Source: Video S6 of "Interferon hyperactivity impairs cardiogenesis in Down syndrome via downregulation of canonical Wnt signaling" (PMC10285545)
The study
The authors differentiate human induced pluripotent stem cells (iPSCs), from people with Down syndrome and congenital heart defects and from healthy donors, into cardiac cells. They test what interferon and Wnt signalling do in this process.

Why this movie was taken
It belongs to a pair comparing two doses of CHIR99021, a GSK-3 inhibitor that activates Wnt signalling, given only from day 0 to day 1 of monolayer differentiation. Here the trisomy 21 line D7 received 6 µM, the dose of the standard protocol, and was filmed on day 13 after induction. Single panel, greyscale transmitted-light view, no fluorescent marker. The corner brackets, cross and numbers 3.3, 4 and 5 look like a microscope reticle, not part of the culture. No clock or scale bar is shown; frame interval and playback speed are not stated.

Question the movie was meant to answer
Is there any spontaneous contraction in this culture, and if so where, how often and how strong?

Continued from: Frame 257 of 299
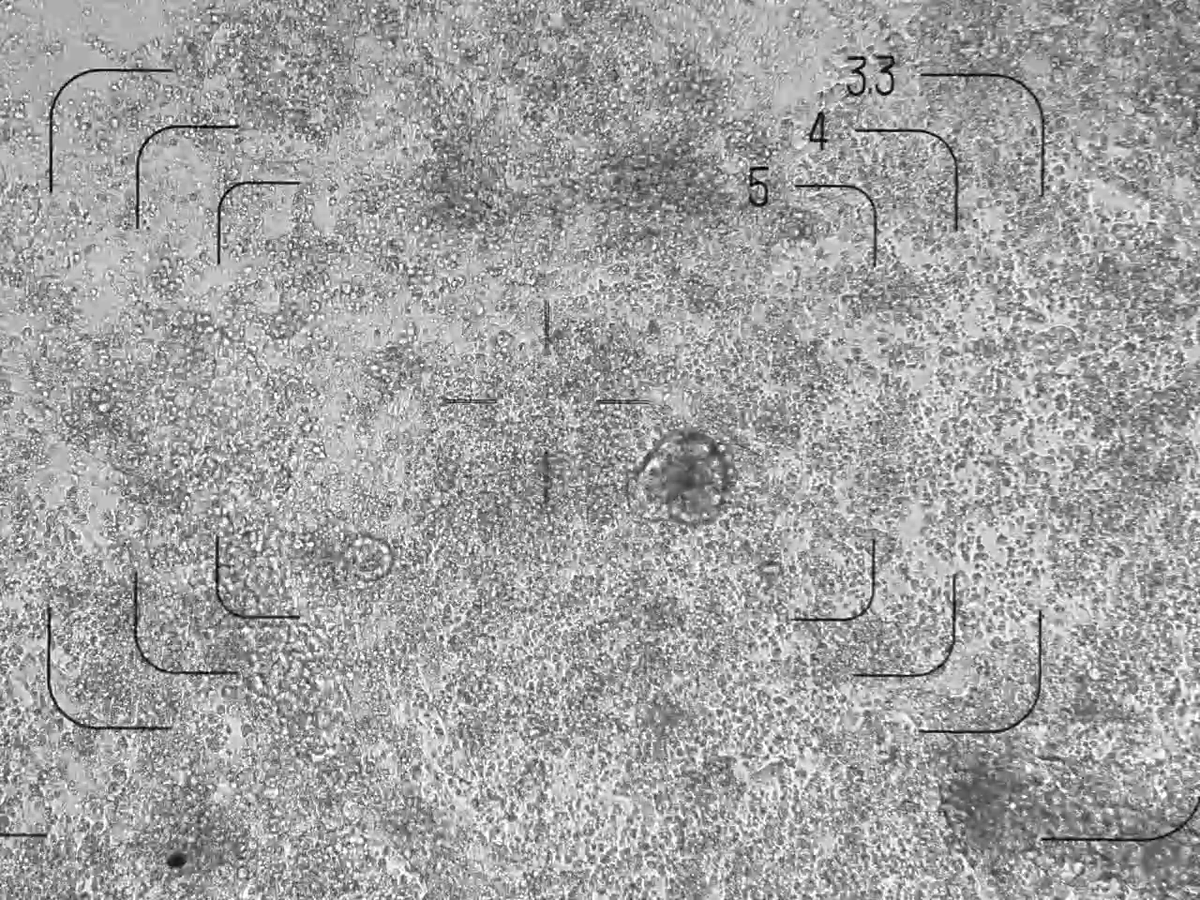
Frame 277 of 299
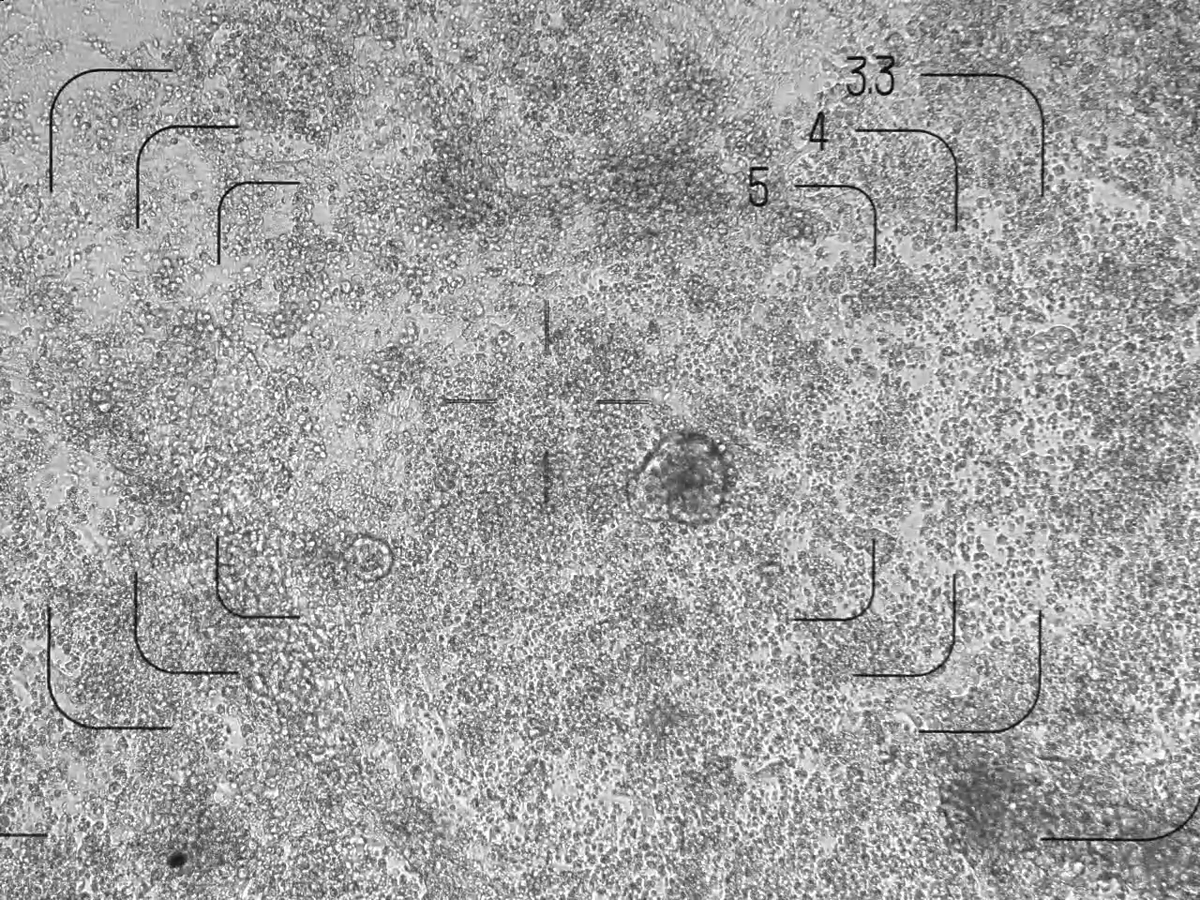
The culture takes its longest pause and then starts to beat again. The preceding intervals were about 27 to 39 frames, but here no cells shorten until frame 277, when the active side begins to move toward the thick patches. The gap between onsets is 49 frames, about 1.6 seconds at ordinary video rate.

A pause with no smaller twitch in the usual group means that the whole group missed its time together, as expected if it follows one pacemaker-like source. That source may have depolarised more slowly for one cycle, or an impulse may have failed to spread; the movie cannot separate them. Variable intervals are common in spontaneously beating stem-cell-derived cardiomyocytes and are not in themselves a sign of trisomy. The dark clusters beyond the large body remain still through the pause and as the new beat begins.

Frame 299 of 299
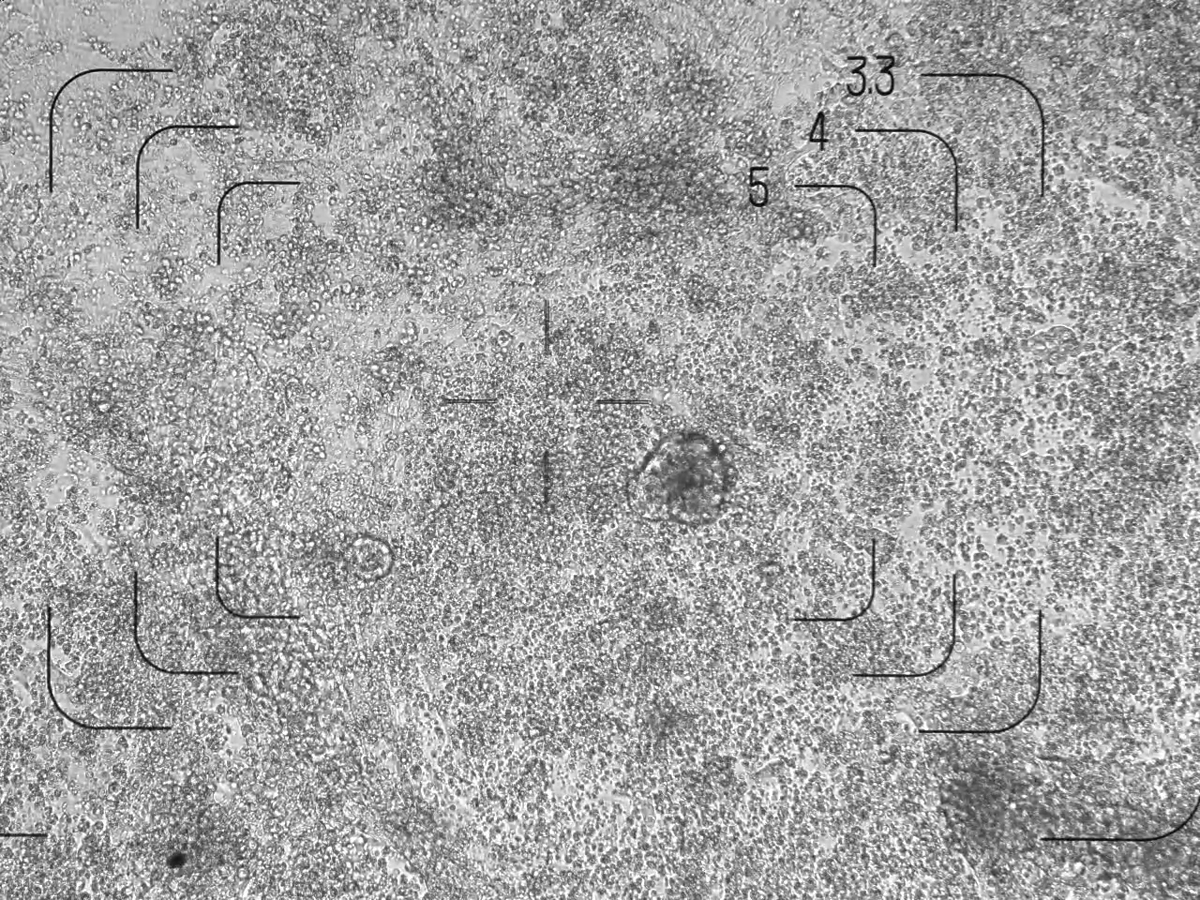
The culture beats once more, peaking at frame 279 and mostly relaxed by frames 282 to 283, and rests to the end. The pull is as large as before despite the long pause, so contraction strength here barely depends on the preceding interval. The last peak closes an interval of about 48 frames.

To the movie's question, the answer is yes: nine spontaneous contractions in 299 frames, at a mean interval of about 34 frames, or roughly 53 per minute if this is ordinary video rate. They are local and weak. About two-fifths of the field moves appreciably, and even there by no more than about a third of a small cell's width; the middle of the field and the dark clustered cells beside the large body stay still. At day 13 the cardiac pathway has therefore produced some coupled, working cardiomyocytes but not a sheet that contracts throughout. The still areas may hold few cardiomyocytes, or immature or uncoupled ones, and the movie alone cannot tie that patchiness to the 6 µM dose, to trisomy 21 or to interferon signalling.

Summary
In cardiac differentiation, a brief GSK-3 block stabilises β-catenin and directs iPSCs to mesoderm; Wnt must then fall for cardiac progenitors to form. Beating requires pacemaker-like depolarisation, calcium release, organised sarcomeres and gap-junction coupling, so visible contraction tests the whole chain. In this trisomy 21 culture, filmed on day 13 after (most likely) 6 µM CHIR99021, the chain works, but only in part of the field. Nine contractions peak at about frames 5, 32, 61, 100, 133, 169, 198, 231 and 279. In each, a broad area on the smaller rounded body's side is drawn toward two thick patches, the farther patch is drawn back toward it, and everything recoils within several frames. The pattern and size of the pull repeat almost exactly, while the intervals vary from about 27 to 48 frames. The middle of the field and the dark clustered cells beside the large rounded body do not move. Gains of detail in the first frames, and its loss and return at frames 251 to 257, were video encoding. The still area may contain few cardiomyocytes, or immature or uncoupled ones; the movie cannot tell which.

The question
There is spontaneous contraction. Where: the sheet around and beyond the smaller body, the two thick patches, a small thick area in the far corner and, slightly, the large rounded body; about two-fifths of the field moves appreciably. How often: every 34 frames on average, roughly 53 beats per minute if this is ordinary video rate, with one long pause before frame 277. How strong: weak, at most about a third of a small cell's width, with no fatigue. In the companion movie of the pair, probably the 10 µM culture, beats come at a similar rate, but about four-fifths of the field moves and the average displacement is roughly four times larger. That fits stronger or more widespread cardiac differentiation at the higher dose, and differentiation to cardiomyocytes is known to be sensitive to CHIR99021 dose [PMC10244346]. It is one field of each, however, so dose, trisomy and interferon cannot be separated here. The first beat is the least certain in detail, because the early frames are coarse.

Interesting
1. A sharp border separates beating from still tissue, and it runs beside the smaller body. The border is certain; its cause is not. The still cells may be non-cardiac, or cardiomyocytes without sarcomeres or coupling. Calcium imaging followed by troponin T, vimentin and connexin 43 staining of the same field would separate these.

2. The large rounded body shifts with every beat, about one frame after the leading sheet, although the layer immediately around it hardly moves. It may be a clump containing its own cardiomyocytes, or be pulled through a thin connection. I am confident of the movement, not of its source. High-speed calcium imaging, or cutting the body free and watching whether it still beats, would test this.

3. The rhythm is irregular while the strength is constant, and the longest pause comes with no partial twitch. One dominant pacemaker-like group probably drives the active area. Recording for several minutes at 37 °C on a microelectrode array would show where impulses start and whether pauses come from the source or from failed conduction.

